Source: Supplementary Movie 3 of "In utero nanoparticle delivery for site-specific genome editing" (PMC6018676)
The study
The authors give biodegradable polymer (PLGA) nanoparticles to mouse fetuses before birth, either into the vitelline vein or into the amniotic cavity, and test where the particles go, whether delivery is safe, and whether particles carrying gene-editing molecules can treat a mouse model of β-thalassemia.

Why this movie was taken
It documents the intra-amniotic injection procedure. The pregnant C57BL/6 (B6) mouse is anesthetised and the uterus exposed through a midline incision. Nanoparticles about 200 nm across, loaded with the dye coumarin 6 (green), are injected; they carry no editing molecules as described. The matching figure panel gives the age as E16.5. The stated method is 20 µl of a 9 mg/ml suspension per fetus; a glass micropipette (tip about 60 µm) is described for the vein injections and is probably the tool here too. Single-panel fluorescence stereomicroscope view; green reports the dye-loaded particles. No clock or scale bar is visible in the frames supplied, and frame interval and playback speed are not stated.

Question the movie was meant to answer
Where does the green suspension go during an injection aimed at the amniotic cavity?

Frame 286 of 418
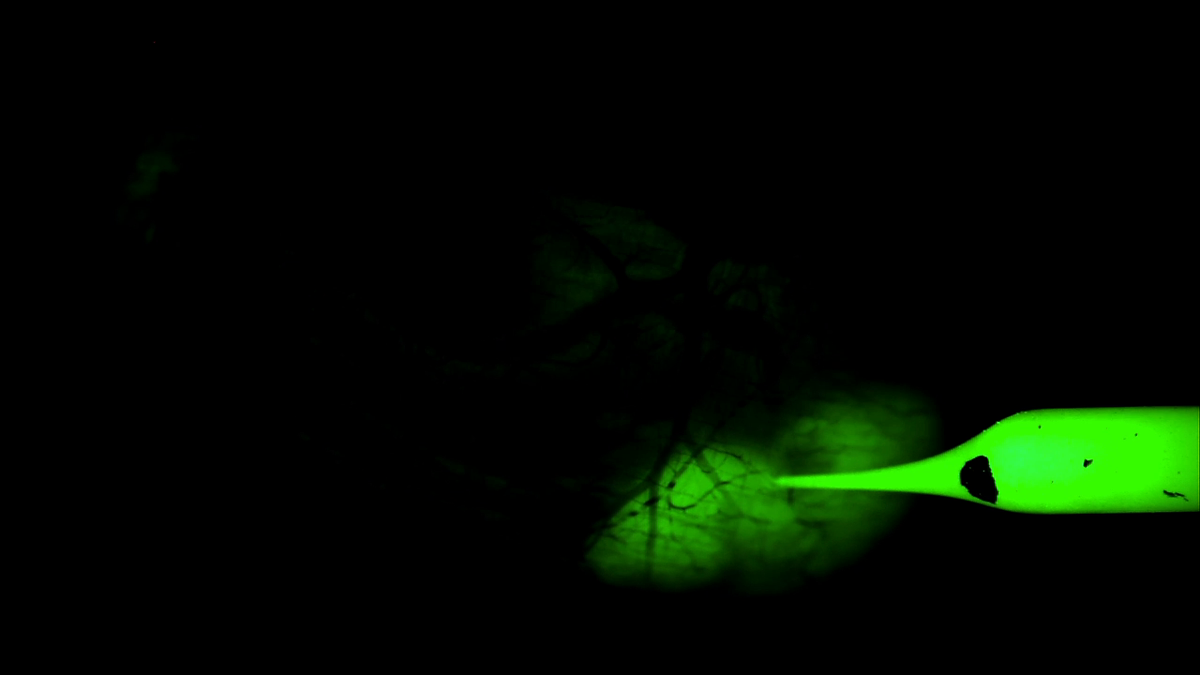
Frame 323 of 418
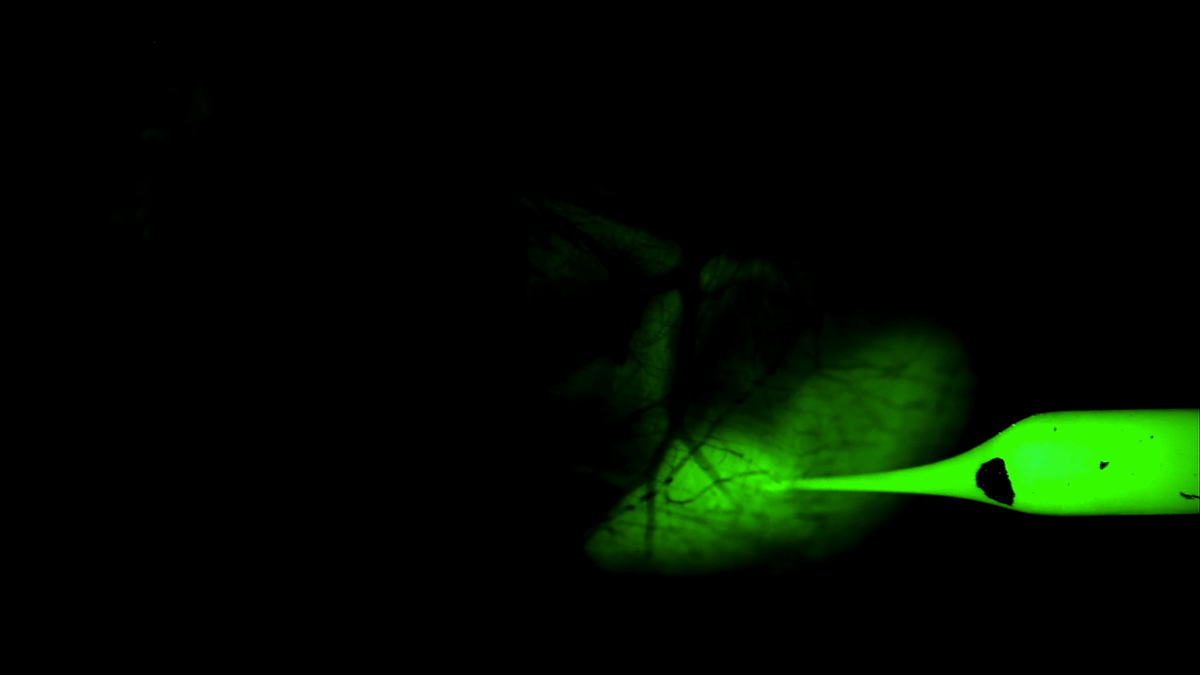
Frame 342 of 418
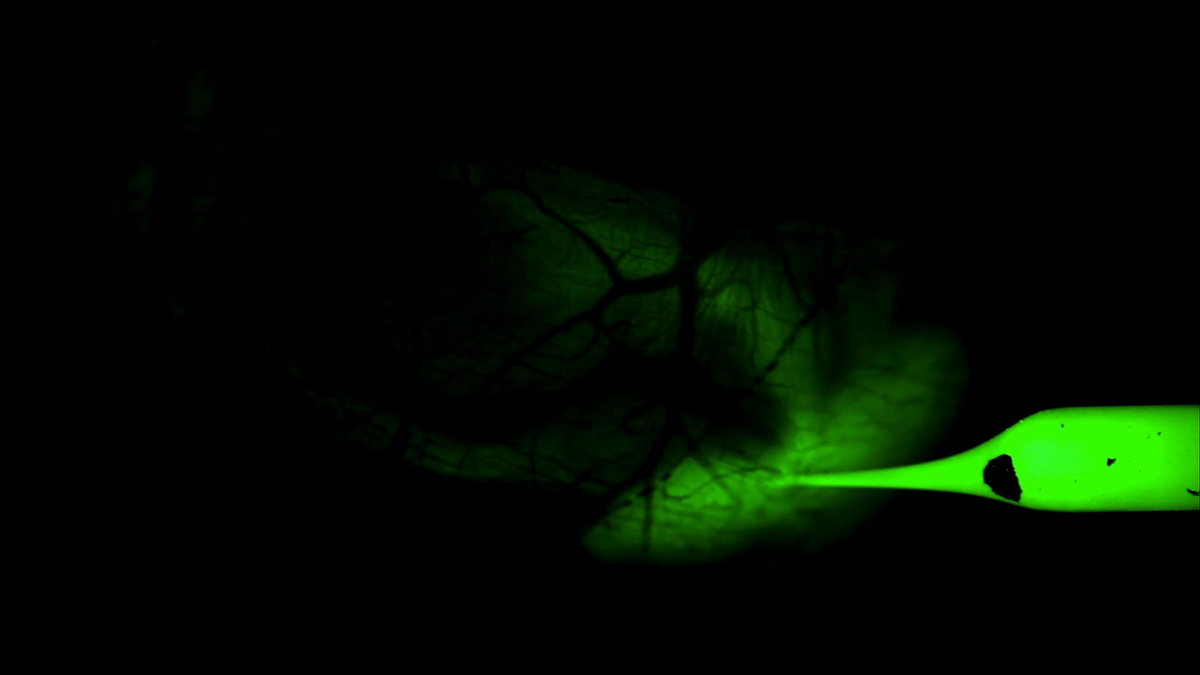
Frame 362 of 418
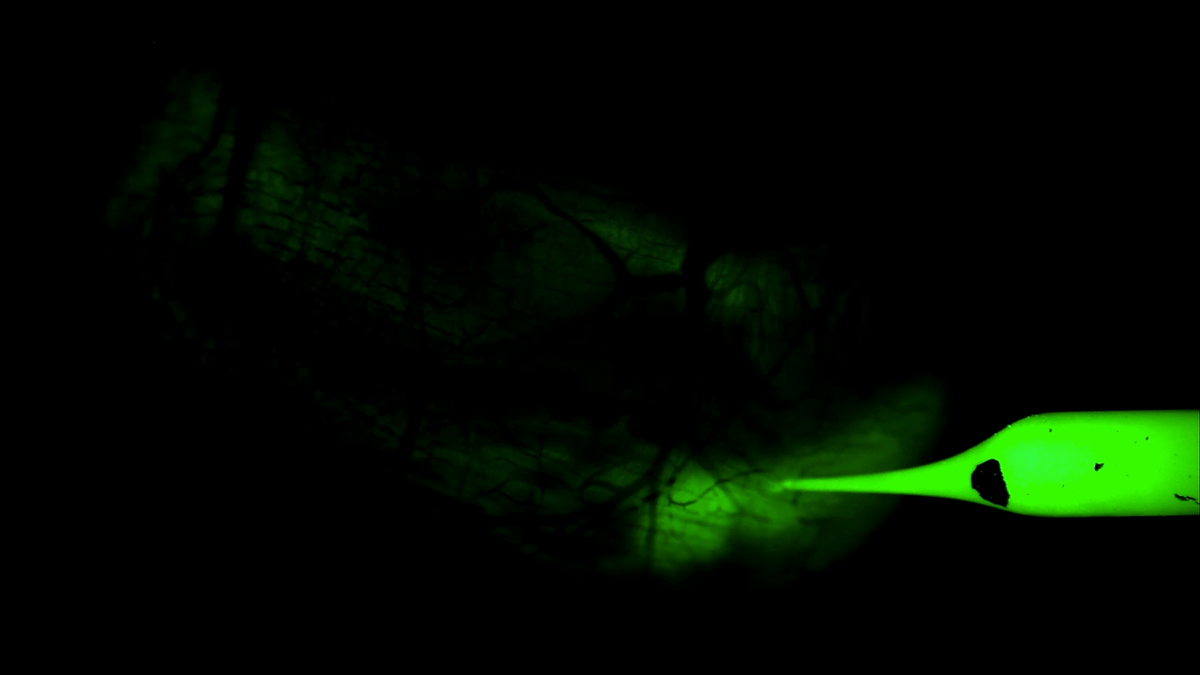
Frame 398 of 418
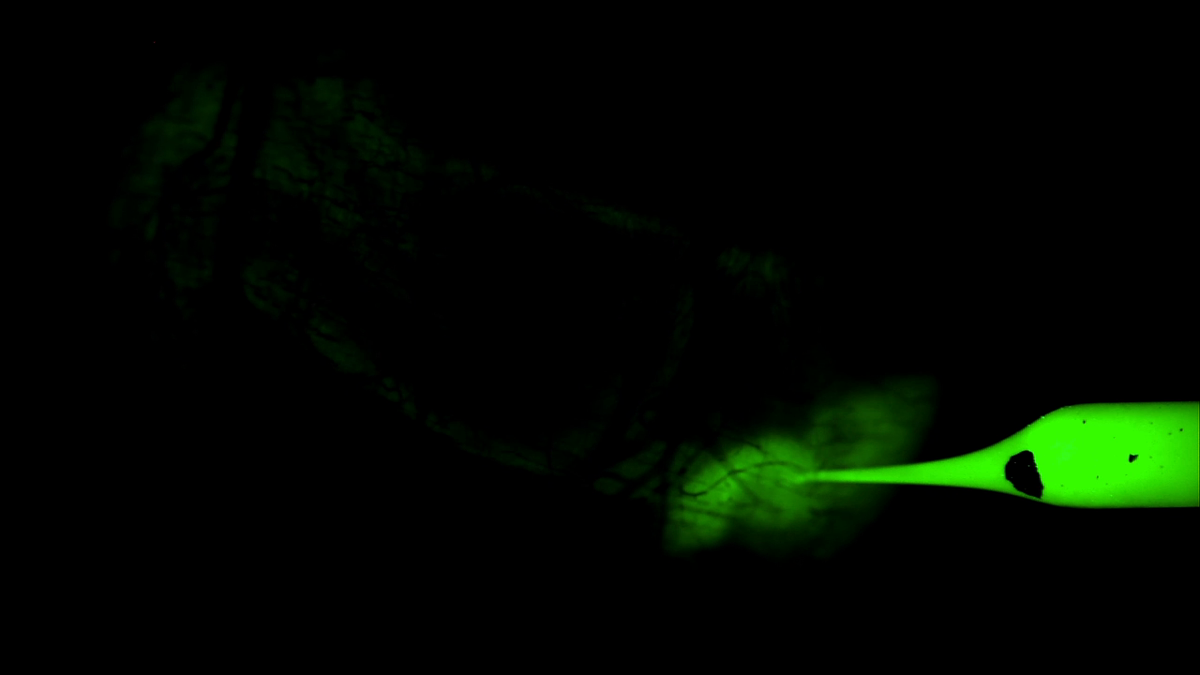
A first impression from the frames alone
The dye film fills and empties repeatedly. Seen: a broad film appears by 265-277, is nearly gone by 300-312, returns by 323-342, has left the central area by 382-398, then refills by 415-418. Bleaching and simple dilution cannot restore lost signal. Established: the fetus is mobile in amniotic fluid, and the uterine wall can contract. Inference: a thin fluid gap opens and closes as the fetus or wall moves, so early spread would be driven by mechanical pumping as well as by injection. The cause is unresolved, and without a clock no period can be given.

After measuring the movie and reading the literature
Injected dye layer comes and goes over fetus
In one filmed injection around a mouse fetus, the visible layer of green particles spread, vanished from view and returned over the same spot three times, probably because the fetus and the wall of its sac were pressed together and released, with the needle's own movement coinciding with four of five changes.

The film really does fill and empty: 3 fills and 2 drains in 1 fetus. Green in a window away from the entry pool rises to 10.5 by frame 271, falls to 0.3 by 300-312, reaches 21.7 near 354, hits the display floor by 382-407 and is back at 12.8 in the last frame. The intervals are unequal, so no rhythm is claimed.

The cause is untested. No clamped needle, brightfield view or paralysed fetus exists here, injection flow cannot be read, and the other 2 movies show vein injection and circulation.

Artefacts fail. No frames repeat, barrel brightness holds, other regions brighten as the centre darkens, and vessels in lit regions stay sharp. But most pixels are exactly zero, so 'empty' means invisible, not absent.

The best physical reading is a thin gap closing and opening. The second drain leaves a smooth convex dark oval, about 5 mm across, with a bright rim; curved dark edges cross the film during the second fill. I infer a fetal surface. Wall vessels near the oval keep their spacing to about 1% in both drains. Over the longer distance to the far left, spacing changes up to 8 pixels in 490, and 14 by frame 398, so slight wall deformation is present. Motion in depth is not excluded.

My check moved weight towards the needle. Relative to the wall, it advances at both drains and retracts at the second fill; the third fill comes with its withdrawal. That is 4 of 5 transitions. Chance alignment is 0.03-0.08 across settings chosen after seeing the trace. Against the needle, the first fill has no unusual step, long withdrawal at 398-407 brought no refill, and whole-trace correlation is not significant. A moving fetus could also push the needle. Wall position also tracks the film (rho -0.75), which again fits either a push from within or pull by the needle.

Spontaneous movement under 2% isoflurane is known for E14.5 mouse fetuses (PMC6679383), and spontaneous uterine motion is also known (PMC1436015). The source paper's Fig. 1 and Supplementary Fig. 4 are static and do not show the cycling.

Verdict: a real mechanical event, with fetus about 0.4 and needle about 0.35 as main driver. It does not establish fetal pumping, and interest is low to moderate.

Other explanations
1. Needle movement, about 0.35 as main driver. For: measured relative to the wall vessel, the needle advances at drain 1 (7-9 px, 2nd-15th percentile) and drain 2 (5-13 px, 0-8th percentile), and retracts at fill 2 (13-20 px, 98th-99th percentile). Fill 3 comes at full withdrawal, with landmarks shifting 17-35 px. That is 4 of 5 transitions. Combined circular-shift fraction 0.03-0.08 over six window settings, chosen after seeing the trace, so suggestive only. Against: fill 1 has no step (39th-61st percentile); the barrel withdrew from +40 to +156 px over 398-407 with no central refill; whole-trace correlation not significant (rho 0.28, p 0.23). The fetus may push the needle.
2. Uterine contraction, about 0.15. For: spontaneous uterine motion is described in isoflurane-anaesthetised mice (PMC1436015). Against: central landmark spacing changes about 1% (2-3 px of 200) in both drains; entry to far left changes up to 4 px of about 560 in drain 1 (277-300), but up to 8 px, and 14 px by frame 398, of about 490 in drain 2. Motion in depth or outside the field is not excluded.
3. Pulsed injection alone, about 0.05: could feed fills, not explain a dark convex shape; flow unreadable.
4. Focus, exposure, bleaching or splice: under 0.03.

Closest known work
Nearest: PMC6679383 (opened), ultrasound of E14.5 mouse fetuses under 2% isoflurane with spontaneous head jerks away from the abdomen. Same: anaesthetic level and a plausible driver. Different: no injected suspension. PMC1436015 (opened): mouse microinjection timed to spontaneous uterine motion; E6.5-7.5. PMC7858264 (opened): expects more intense motion at older fetal stages; no intra-amniotic dye in the passages read. PMC11180618 (opened): uterine contraction imaging, early pregnancy. PMC6018676 (source, opened). Left as new: only the visible opening and closing of a dyed film, in one fetus; searches of titles and abstracts found no match, which is weak evidence of absence.

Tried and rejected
Barrel debris as flow meter: specks fixed to the glass, zero shift. Jitter as a clock: scattered long-period components. Raw barrel position gave drain 1 an ordinary step (19th percentile) and a four-event fraction of 0.10; measuring relative to the wall reversed this for drain 1. Barrel position against film: rho 0.14, p 0.36. Wall-vessel x position against centre film: rho -0.75; the one-sided test run (positive direction) gave 0.985, so about 1.5% on the negative side, untested beforehand and only a few px, but it means film and wall shift are associated. False template matches discarded: left branch at 350-359 (scores 0.28-0.40) and far left after frame 300 (about 24 px jumps). Several central matches in drain 1 score only 0.4-0.6. Global dimming rejected.

